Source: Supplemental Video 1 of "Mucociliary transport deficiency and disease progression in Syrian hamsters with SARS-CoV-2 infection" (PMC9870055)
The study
The authors inoculate golden Syrian hamsters through the nose with SARS-CoV-2 or with vehicle (mock), and follow virus, tissue pathology and the working of the airway surface up to 7 days later. Airway function is measured in freshly excised tracheas by micro-optical coherence tomography (µOCT).

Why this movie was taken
It is the representative real-time recording from a mock (vehicle, uninfected) animal, for comparison with an infected one. The ventral side of the trachea was excised, kept moist on medium-soaked gauze, sealed in a dish and imaged through an acrylic window. It is a single greyscale panel with no stain or label; brightness is reflected light. The method images the epithelium and the liquid and mucus layer over it; reflective particles in mucus appear bright, and moving cilia make the signal change over time. No clock, scale bar or labels are seen in the frames supplied; the frame interval is not stated.

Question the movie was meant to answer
In an uninfected trachea, is there movement at the epithelial surface and in the layer above it, where, and of what kind?

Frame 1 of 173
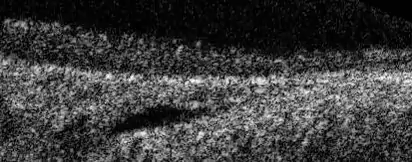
This is the inner lining of an uninfected hamster trachea in cross-section, a tissue that cleans itself. Ciliated cells beat in a thin, watery periciliary layer, and their tips push the overlying mucus, supplied by secretory cells, along with whatever it has trapped. In the living animal this mucus travels toward the larynx. In uninfected hamster trachea, ciliated cells are patchy, covering about 40% of the surface, and SARS-CoV-2 strips nearly all cilia by day 3 (PMC9102945), so this mock animal supplies the baseline.

A grainy, dim band lies between the dark lumen and much brighter tissue, deeper at one end than the other. In excised trachea this method shows, from the lumen, mucus, cilia with periciliary liquid, epithelium, then lamina propria (PMC3553101). By that order the dim band is probably mostly epithelium, with cilia and any mucus confined to its lumen-facing rim, and the bright edge beneath is probably the basement membrane and lamina propria. A band of still mucus is the alternative. Deeper, a dark slit could be a vessel, a gland space or a separation from excision. One frame cannot show whether cilia beat or mucus moves.

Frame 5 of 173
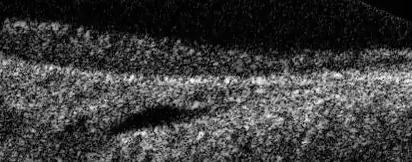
The lumen-facing rim of the band is already in motion, while everything beneath it stays put. Along most of the section the rim's grain is largely replaced from one frame to the next, but the lower part of the band keeps most of its pattern and the bright boundary and wall keep more still. This split supports reading the lower band as epithelium and the rim as the ciliated surface with its liquid and mucus. Movement faster than the frame interval would do this, whether beating cilia or the mucus they stir; speckle alone would affect tissue of the same brightness equally.

Two places in the upper band differ. A patch at the deepest end keeps its pattern, so it is probably unciliated surface or held mucus. Partway down the slope, a bright reflector at the base of the rim keeps one site in all five frames. No clump can be followed far enough to give a direction, and the band keeps its depth.

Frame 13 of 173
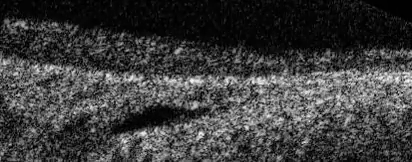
The rim keeps renewing its grain over tissue that holds its pattern, so movement is confined to the lumen-facing surface. Whole-tissue drift cannot explain this, because the lower band, the bright boundary and the spots around the slit persist throughout. Cilia beating faster than the frame interval, or mucus stirred by them, would fit; the frames do not separate the two.

Beside the still patch at the deep end, a reflective clump in the outermost rim appears to shift by about its own width toward that end, closing on a neighbour. Two clumps merging or exchanging brightness could mimic such a step, so I give it little weight. On the slope, the bright reflector at the base of the rim stays within a few pixels of one site and changes brightness from frame to frame. It is probably attached to the epithelial surface, such as a ciliary tuft or mucus held at a cell apex. The band keeps its depth, with no visible gain or loss of liquid.

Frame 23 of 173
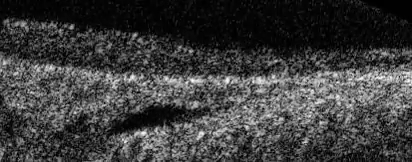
The rim still turns over within a frame while its larger clumps outlast that change, so fast and slow movement coexist at the surface. The fast part fits cilia, or the thin fluid around them, moving between frames; the clumps are probably mucus or trapped particles riding on top. Several of them remain near their sites over the deeper half. Late in the interval, one weak clump over the thinner half creeps toward the thin end, too briefly here to stand for transport.

The bright reflector on the slope keeps its place at the base of the rim, supporting attachment to the surface. Absolute brightness changes are large in the wall below, but mainly because the wall is brighter: its pattern persists from frame to frame, and the rim's does not. A short reflector there varies slowly without moving. The bright boundary also holds its pattern, so any beating cilia are at the lumen-facing rim and not there. Band depth is steady.

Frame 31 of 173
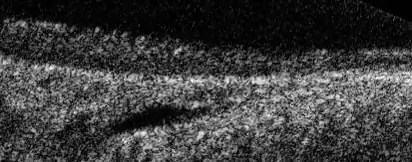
Material on the surface now creeps, though slowly and in both directions. Over the deeper half, two clumps in the outermost rim each shift a few pixels toward the deep end, about half a clump width, while the epithelium beneath stays still. Their parallel movement argues against chance speckle and for mucus sliding slowly over the cells. Over the thinner half, a weak clump moves toward the thin end. The surface material is therefore not carried as one sheet in this plane.

The bright reflector farther down the slope is a separate feature. It stays at one site at the base of the rim, brightening and dimming from frame to frame, and should not be mistaken for a clump passing repeatedly. It is probably attached to the surface. The grain of the rim continues to be replaced within a frame, much faster than in the wall, which supports active movement at the surface without identifying it as a ciliary beat. The band keeps its depth.

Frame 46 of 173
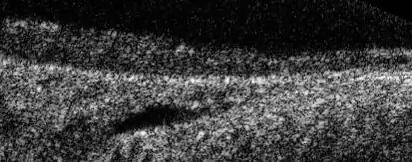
The two clumps over the deeper half continue their creep toward the deep end, so surface mucus there does move along the section, if slowly. Since they were first followed around frame 22, they have travelled roughly nine and seven pixels, about one clump width or a little more. A third, nearer the middle of the slope, moves the same way over a similar distance. Slow mucus drawn over the cells, possibly by cilia and possibly by settling or drying after excision, would fit; the movie does not distinguish them.

The reflector farther down the slope stays at its site and sometimes looks double, so held and creeping material lie side by side. The patch at the deepest end is also still. Over the thinner half, a faint column rises from the bright boundary into the band and stays brighter than its surroundings throughout. Its steadiness and its position below the moving rim make a tissue projection or duct likelier than beating cilia. Band depth is unchanged.

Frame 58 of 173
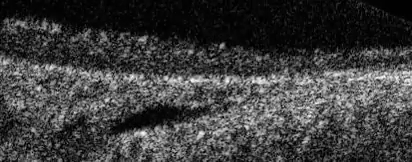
The creeping clumps over the deeper half fade early in this interval, and the surface there returns to unresolved renewal of fine grain. They may have left the imaging plane or dispersed. Over the lower slope, a compact clump gathers at the lumen boundary during the second half and stays near one spot with small shifts to either side, sharpest at the close. It could be mucus entering the plane and catching on slower material; it gives no direction.

The slope reflector at the base of the rim remains at its own site throughout, changing only in brightness, and the patch at the deepest end keeps its pattern. The rim between them loses most of its pattern in a single frame, whereas the epithelium and wall do not, so active movement at the surface continues. The column over the thinner half stays visible and fixed, in continuity with the bright boundary, again fitting tissue better than a tuft of cilia. Band depth is unchanged.

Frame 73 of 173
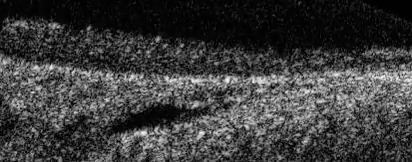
Surface material on the slope now creeps toward the thin end, the opposite way to the clumps nearer the deep end before. One clump moves a few pixels, while another, just beyond the fixed slope reflector, moves about eleven pixels, more than a clump width, in some twelve frames. The epithelium beneath does not move, so this is mucus or trapped material sliding over the cells. Near the deep end a small clump also edges toward the thin end late in the interval. Ciliary transport would explain it, but passive relaxation of the mucus is not excluded.

The compact clump at the lumen boundary on the lower slope disappears at the start without a path onward. The fixed reflector and the deepest patch stay in place, so transport is uneven along the surface. Fine grain in the rim still turns over within a frame and that in the wall does not, which supports fast movement at the lumen-facing surface. Band depth is unchanged.

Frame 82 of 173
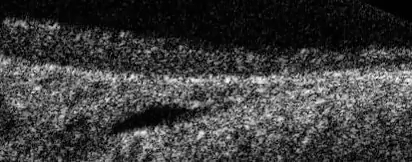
The creep toward the thin end continues briefly and then fades from view. The clump beyond the slope reflector advances a little farther, to roughly two clump widths from where it was first followed near frame 62, before it is lost. A small clump near the deep end edges the same way and also fades. Loss after a short path fits slow mucus passing out of the imaging plane or dispersing, so the distance carried cannot be judged.

The bright clump that stands out midway through the interval is not new material arriving: it is the fixed reflector on the slope, which becomes especially strong for a few frames at its usual site. Its rapid brightening without displacement fits an attached structure stirred or tilted by movement around it. Over the thinner half, another clump gathers late and stays near one place. The deepest patch, epithelium and wall keep their patterns, while the rim keeps renewing. Band depth is unchanged.

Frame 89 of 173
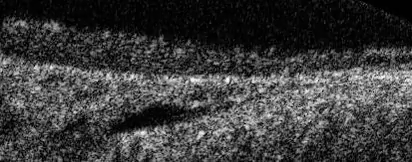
The surface changes shape briefly over the thinner half: right after the last note a notch opens at the lumen boundary beside a small hump, then evens out over the next frame or two while the tissue beneath stays in place. A clump or ripple of mucus crossing the plane would fit. It is too short-lived to give a direction.

Near the deep end, a clump in the outermost rim creeps a few pixels toward the deep end, away from the slope. This is the same direction that clumps there took earlier, and opposite to recent movement on the slope. The compact reflector on the slope keeps its fixed site and is bright in every frame, so its apparent losses are changes in strength. The column over the thinner half stays attached to the bright boundary, fitting a tissue projection. Rim grain continues to be replaced within a frame, far faster than wall grain, so the surface is active although a beat is not resolved. Band depth is maintained.

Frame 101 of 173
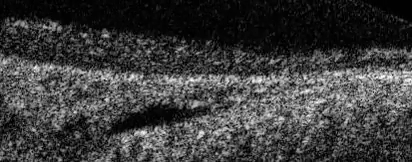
Surface clumps creep away from each other at the two ends of the section, which is clearer evidence of slow movement than single steps. The clump near the deep end continues toward that end, reaching about eight pixels, rather more than its own width, since frame 83. Over the thinner half, another moves about five pixels toward the thin end. Tissue beneath both keeps its pattern. Mucus drawn in different directions by neighbouring ciliary patches could do this; so could slow spreading of the layer, or curved flow seen in one plane. It is not one-way clearance of a continuous sheet.

Other clumps at the lumen boundary come and go without a path, probably by crossing the plane or through speckle. The slope reflector and deepest patch stay at their sites. In the wall, a short reflector varies in brightness without moving. The rim still renews within a frame where the wall does not. Band depth shows no visible drying.

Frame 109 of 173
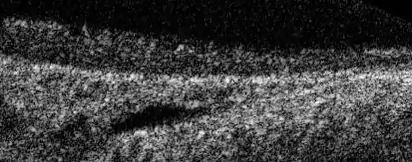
The outermost surface changes most at the end of this interval: beside the deepest patch small reflections gather at the lumen boundary, and in the last frame a narrow peak projects into the lumen. A mucus strand or a clump crossing the imaging plane would fit, but one frame gives no direction. The patch itself keeps its pattern, so the strand may be lifting from its edge.

The compact clump that stands out farther down the slope in the same frame is the fixed reflector at the base of the rim, so the two changes need not be linked. Over the thinner half, a clump creeps slightly farther toward the thin end, and another on the lower slope shows a weak shift that way. The column remains fixed to the bright boundary. At the thinnest end, a bright cap lies over a darker strip; by the layer order this strip could be epithelium as readily as periciliary liquid, so it does not measure hydration. Rim renewal continues.

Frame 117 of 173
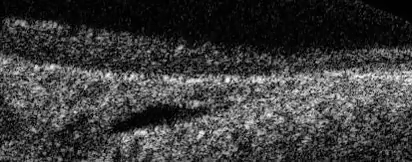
The projecting strand beside the deepest patch is gone by the next frame, so it was either a brief lift of mucus or material crossing the plane. The patch keeps its pattern throughout and remains the least mobile part of the surface. Over the thinner half, the creeping clump advances a few more pixels toward the thin end, so that since about frame 85 it has moved roughly twelve pixels, or one to two clump widths. Such persistence over still tissue favours slow mucus movement over speckle. On the lower slope, by contrast, a reflection wavers without a settled direction.

The slope reflector dims and brightens at one site but stays distinct in every frame, which fits an attached structure. The column over the thinner half stays in place as well. Grain in the rim is replaced within a frame, whereas the wall keeps its own, so fast movement remains confined to the lumen-facing surface. Band depth is unchanged.

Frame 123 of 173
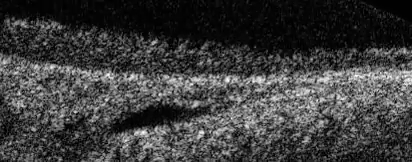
The surface roughens late in this interval, after several frames of mostly fine renewal. In the last frame small bumps stand along the slope at the lumen boundary. Mucus lifted or stirred by cilia could do this, as could material crossing the plane, and one frame cannot separate them. I give the slanted look of the grain no weight as a sign of shear, because the edge of the image field slants in the same sense and depth blur would follow it.

The slope reflector remains distinct at its usual site in every frame, and the deepest patch keeps its pattern. No clump makes a convincing advance toward either end in these few frames. The wall shows changes in brightness around short reflectors, but its pattern carries over from frame to frame and the rim's does not, so the surface is genuinely more active than the tissue. The bright cap over the darker strip at the thinnest end persists. Band depth is unchanged.

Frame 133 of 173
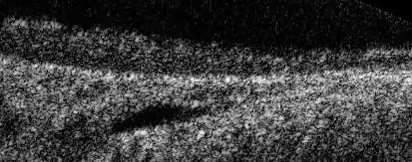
The bumps along the slope settle quickly, and slow creep toward the thin end becomes visible on the lower slope. A clump in the rim there shifts about four pixels that way while the epithelium beneath stays in place. It has the slow pace of earlier creeping clumps, needing tens of frames to cover its own width or two, so it probably reports mucus slipping over the surface, not the rapid movement that renews the finer grain.

Nearby, the bright slope reflector keeps its site. Reflections seen on either side of it need not be one clump going back and forth; a fixed reflector and passing material explain the order better. The deepest patch is still, and the bright cap at the thinnest end stays over its darker strip. A flatter reflector in the wall weakens in place, but the wall otherwise carries its pattern from frame to frame. Rim renewal continues, and band depth is unchanged.

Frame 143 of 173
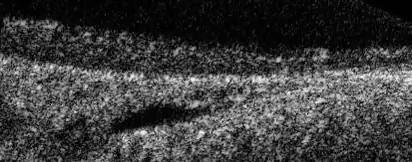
A clump at the lumen boundary now moves frame by frame toward the thin end, the clearest short run of surface movement so far. It lies where the band begins to thin and advances about six or seven pixels, roughly its own width, between frames 133 and 140, several times faster than the earlier creep. The epithelium beneath stays in place. A second reflector appears just below it and stays near one site after the upper one is lost. Mucus carried briefly over slower material near the cells would give this pattern.

Farther toward the thin end, another clump also begins to shift that way, and the lower-slope clump still edges along at its slower pace. Three sites moving the same way support transport toward the thin end over this half, though each path is short. The deepest patch and slope reflector remain fixed. Fine grain in the rim renews within a frame, unlike that in the wall, without a resolved beat. Band depth is unchanged.

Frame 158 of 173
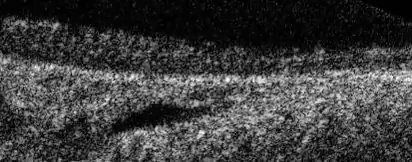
The movement toward the thin end slows and breaks up. The clump farthest along advances to about ten pixels from its start near frame 136, one to two clump widths, before it falls back slightly and is lost; the lower-slope clump edges on a little and fades. The reflector left behind where the band begins to thin stays near its site, with at most a slow shift. Mucus that slips and then catches would fit, as would material leaving the plane. The earlier run was therefore real but not sustained in view.

On the slope, the bright reflector at the base of the rim keeps its site, and the deepest patch is still. The column over the thinner half remains at least a third brighter than its surroundings, attached to the bright boundary, as expected of a tissue projection. The rim keeps losing its grain within a frame while the wall retains it. Band depth is unchanged.

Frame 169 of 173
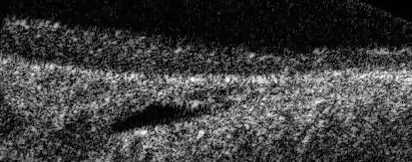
The surface keeps renewing its fine grain, but I find no clump that makes a clear advance during this interval. Reflections over the slope and thinner half come and go near their sites, and a compact one with a short streak appears between them only at the close. Slow, patchy mucus movement has probably paused in this plane or continues across it; speckle may add to the shorter-lived reflections.

The slope reflector stays at one site, brightening and dimming from frame to frame with no memory of its last level. An attached structure in moving surroundings would do this, including a ciliary tuft beating between frames, but no rhythm identifies it. The rim loses its pattern within a frame and the wall does not, so the surface remains active. The column is continuous with the bright boundary and steady, favouring tissue over cilia. The darker strip at the thinnest end persists, but cannot be assumed to be periciliary liquid.

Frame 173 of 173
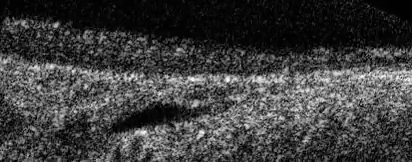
The movie closes with the surface rim still active over still tissue and no clump that can be followed in these last frames. Fine grain in the rim is largely replaced within each frame, while the lower band, the bright boundary and the wall carry their patterns over. The slope reflector stays at its site and the deepest patch is unchanged. The compact clump between slope and thin end is lost, adding no evidence of direction.

The column over the thinner half persists in continuity with the bright boundary, probably as part of the tissue.

As a baseline, this mock trachea shows a thin, fast-changing surface over stable epithelium, with mucus that creeps in short runs: toward the deep end over the deeper half and mostly toward the thin end elsewhere. Sustained one-way clearance and a ciliary beat rate are not shown. The darker strip at the thinnest end may be epithelium, so I cannot judge periciliary depth or hydration from it.

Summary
The trachea clears itself when ciliated cells push mucus and trapped particles along; in the living animal this carries them toward the larynx. In this uninfected trachea, movement is concentrated in a thin rim facing the lumen. Over all 173 frames (real time unknown, as no interval is given), the rim replaces most of its grain from one frame to the next. The dim band beneath keeps much of its pattern and the brighter wall keeps more, so the band is probably epithelium over lamina propria, not a deep pool of mucus. In the outermost rim, clumps creep over still tissue at roughly 0.2–0.5 pixels per frame: toward the deep end in frames 22–48 and 83–100, and toward the thin end in frames 62–80, 85–118 and 112–148. One moves faster in frames 133–140. A patch at the deepest end and a reflector on the slope stay put. Band depth is steady. Sustained one-way clearance is not seen.

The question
Yes: there is movement at the lumen-facing surface, of two kinds. First, the rim changes faster than the frame interval. Its pattern correlates only about 0.3 between successive frames, against about 0.75 for wall of the same brightness, so speckle common to all tissue cannot explain it. Beating cilia, stirred liquid or fast mucus could. No steady beat stands out beyond what the wall shows, although an imposed 20% rhythm would have been detectable at most rim sites; irregular or undersampled beating remains possible. Second, mucus clumps creep by one to two clump widths, mainly toward the deep end over the deeper half and toward the thin end over the thinner half. The directional bias is present in the rim and absent from the wall; on the slope between, it rests on individual clumps. The movement is short and patchy in this plane, and its driving force is not shown. Flow across the plane could escape these frames.

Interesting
First, a reflector at the base of the rim on the slope stays at one site in every frame, yet its brightness has no memory from frame to frame. It may be a ciliary tuft, or mucus held at a cell apex and shaken by neighbouring cilia. Confidence is high that it is fixed, low for its identity. Faster imaging of that site, with cooling or a mucolytic, would separate these.

Second, surface clumps creep in opposite directions while the patch at the deepest end stays still. Ciliation in hamster trachea is patchy, about 40% of the surface (PMC9102945), so neighbouring patches may drive mucus differently; spreading or drying after excision could also do it. Confidence is moderate for the creep, low for the cause. Volumetric µOCT with tracer beads, then cilia staining of the same site, would test it.

Third, the layer order itself. Published µOCT of trachea shows cilia and periciliary liquid above epithelium and lamina propria (PMC3553101), and here only the rim moves fast. The faint column over the thinner half is steady and joined to the bright boundary, so it is probably tissue, perhaps a fold or duct, and the darker strip at the thinnest end may be epithelium. Confidence is moderate; still mucus over unmoving cilia is the alternative. Matched histology would settle it, and periciliary depth should not be read from the strip until then.

